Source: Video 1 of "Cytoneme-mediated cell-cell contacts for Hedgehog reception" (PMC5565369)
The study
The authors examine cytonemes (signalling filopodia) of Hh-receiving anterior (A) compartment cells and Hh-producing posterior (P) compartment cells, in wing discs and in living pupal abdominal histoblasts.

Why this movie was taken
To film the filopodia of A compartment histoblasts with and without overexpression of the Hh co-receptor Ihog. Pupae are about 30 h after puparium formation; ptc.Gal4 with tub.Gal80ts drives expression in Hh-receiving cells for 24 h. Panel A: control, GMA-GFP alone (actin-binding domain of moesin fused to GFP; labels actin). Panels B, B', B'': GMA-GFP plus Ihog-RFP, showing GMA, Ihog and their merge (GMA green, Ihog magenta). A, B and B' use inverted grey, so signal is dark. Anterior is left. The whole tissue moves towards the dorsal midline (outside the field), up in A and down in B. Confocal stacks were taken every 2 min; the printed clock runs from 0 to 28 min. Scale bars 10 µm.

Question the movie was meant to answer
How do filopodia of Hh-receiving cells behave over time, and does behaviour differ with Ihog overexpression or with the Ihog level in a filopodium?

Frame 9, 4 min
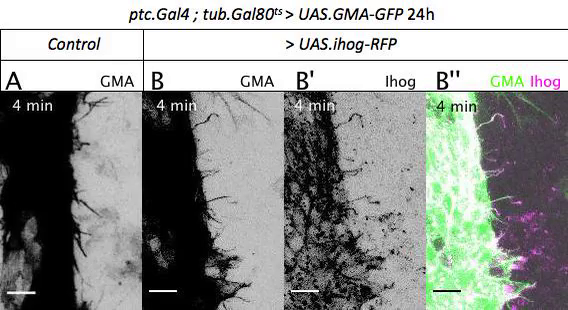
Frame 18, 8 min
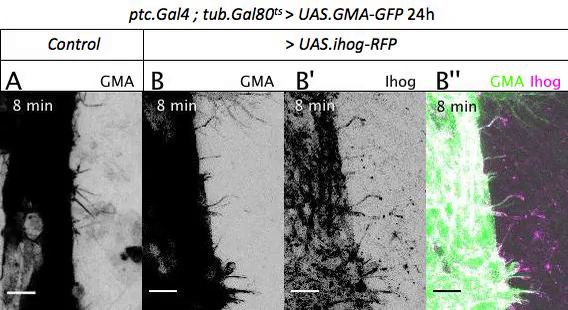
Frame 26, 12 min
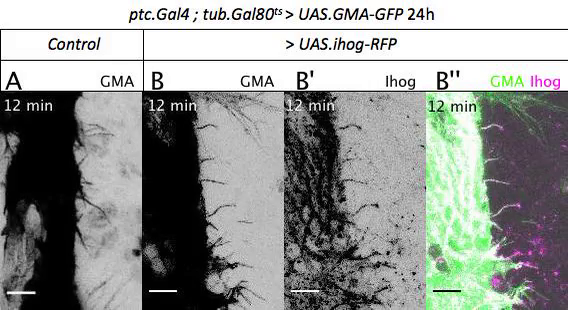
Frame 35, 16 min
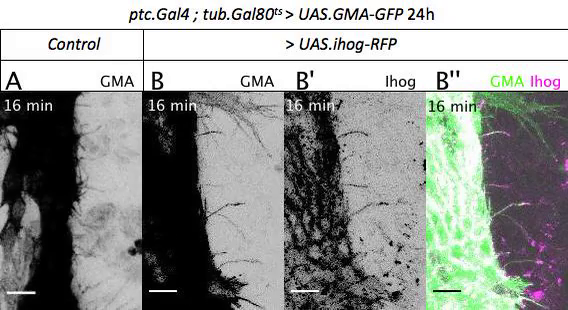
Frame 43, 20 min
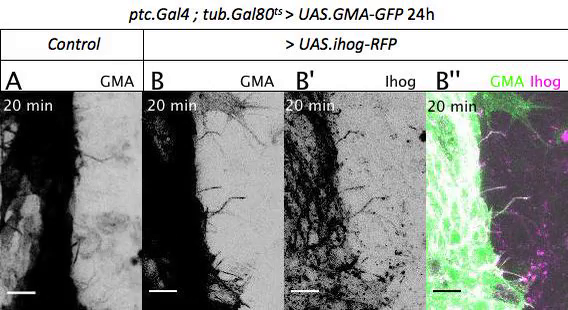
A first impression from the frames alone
Long-lived Ihog-rich filopodia hook, kink and straighten as if held distally while their bases drift. Seen: the upper filopodium lasts all 28 min, hooks, opens and straightens. The kinked one elongates, bends and then becomes a smooth arc, while its distal part by eye drifts less than the border. Established: Ihog can bind Ihog on apposed membranes and stabilise cytonemes. Inference: the distal part may be tethered to posterior membrane, matrix or another cell, making the bend a readout of pulling or compression. Straightening could mark taut loading or release of the tether.

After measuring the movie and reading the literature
One filopodium tip stays put as tissue slides
In one fly pupa, the outer part of one of two long-lived signalling filopodia that were tracked kept its position along the direction of tissue movement for 28 minutes while its tissue slid about 14 micrometres past; what holds it there was not tested.

No test here can show a tether: no cut, no labelled matrix or posterior membrane, no adhesion-defective Ihog. What follows is motion only, from one pupa.

Receiving cells of the pupal abdomen send filopodia over Hedgehog-producing territory while the epithelium slides towards the dorsal midline. A free filopodium should ride with its cell; one stuck to something fixed should be left behind. Of the two filopodia named, one of two is left behind.

In the Ihog panel the anterior cells slide 14-16 um in 28 min, about 0.5 um/min. The midway filopodium's Ihog-rich distal segment moves along the border at 0.05 um/min, not distinguishable from zero, and its tip at 0.00; its visible base moves at 0.29. An Ihog kymograph without hand-read endpoints shows a level track over all 15 time points, scoring 92 against at most 66 in scrambled data, while other features of the strip move with the tissue. The same test on actin (GMA) does not detect it: 45 against 48.5. The shaft turns from -5 to about -30 degrees. It also grows outward abruptly at 12-14 min, so it is not held in every direction.

The upper filopodium persists, hooks at 4-6 min and opens, but its distal part travels 10 um, near its base's 13.7 um. It opens while shortening from 14.5 to 7.4 um, which fits retraction of the hook better than a tether pulled taut. Path/chord of the midway one fluctuates without a clear kink-to-arc sequence. Picked control filopodia bend as much (up to 2.05), and bent filopodia persist in Video 2 where tissue barely moves. Bending is not a readout of tethering here.

Posterior puncta seem to move with the tissue (weak), which argues against a posterior-cell partner and leaves basal matrix, larval cells or blood cells. Distal lag also appears in the control panel, contaminated by static bodies, so dependence on Ihog is not shown. In Video 2A shafts show no lag, but drifting cells dominate; Video 6 drifts too slowly. So no other movie repeats it.

The paper plots base-to-tip extent and lifetime, which cannot show that a tip stays put as tissue moves. Later work attributes stability to Ihog-Ihog and Ihog-glypican binding and calls such cytonemes 'frozen'. What is left as new is one level track in a sliding tissue: a single case worth testing, not a rule.

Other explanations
1) Generic lag: filopodia over a stationary basal surface are dragged without Ihog adhesion (about 20%). For: control panel A slides less distally and its segments slope in the trailing direction (mean +12 degrees, 4 to 20). Against: contamination by static bodies; in Video 2A the shafts show no lag; slopes of -12 degrees occur where tissue is static (Video 2B) and panel B's own slope, -4, includes zero (-10 to 2); U is carried. 2) Active growth and steering happen to keep K's tip level (about 15%). For: tip is active in x, U shows no hold, only one case. Against: level for 15 time points. 3) Identity switch: several filopodia using one place in turn (about 10%). For: 2 min gaps, faint distal break at 4 min, GMA line test negative. Against: continuous Ihog track and the authors' long-lived curves for Video 1B. 4) Twist or buckling of the actin core could make U's hook without a tether; known in other cells (PMC8960877); untested here. 5) Drift or display artefact: unlikely for K, since tissue and filopodium share each image and move differently and a neighbouring strip has no fixed pattern.

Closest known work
Nearest: PMC9512826 (opened, passages): Ihog-stabilised cytonemes called static ('frozen') for up to 9 h, with a model of orientation and curvature from Ihog and glypican levels. Same: persistence. Different: no position relative to a sliding tissue found. PMC5565369 (source, opened): same movie; extent and lifetime only. PMC8131103 (opened, passages): Ihog-Ihog trans binding, helped by glypicans, stabilises wing-disc cytonemes; same adhesion idea, no anchoring in a moving tissue found. PMC8410076 (opened, passages): histoblast movies of Ihog variants, extension curves; suggests Ig domains might bind matrix components other than glypicans. PMC8960877 (opened, passages): filopodia bend, buckle and coil by twist. PMC6689027 (abstract only): filopodial tips adhere to matrix and grow under pulling. Left as new: one Ihog-rich cytoneme segment level while its tissue slides 14 um. Seven searches showed no such report; full texts were not searched.

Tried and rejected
Tissue speed inside control panel A: interior saturated (84% of pixels below 10), so the border profile was used (-3 px/2 min). Puncta displacement histograms gave ambiguous peaks. First orientation measure was swamped by the border edge; segment angles proved undiagnostic because static tissue also gives tilted filopodia. Video 6 first run returned nothing; the rerun found drift too slow. In the line test the GMA strip misses K, U's start lies above the scanned range so U was not tested, and the control strip beats its null at nearly all velocities because of diffuse bodies, so there is no filopodium control. 'Both filopodia are held' was rejected for U. Bending as a tether readout was rejected.

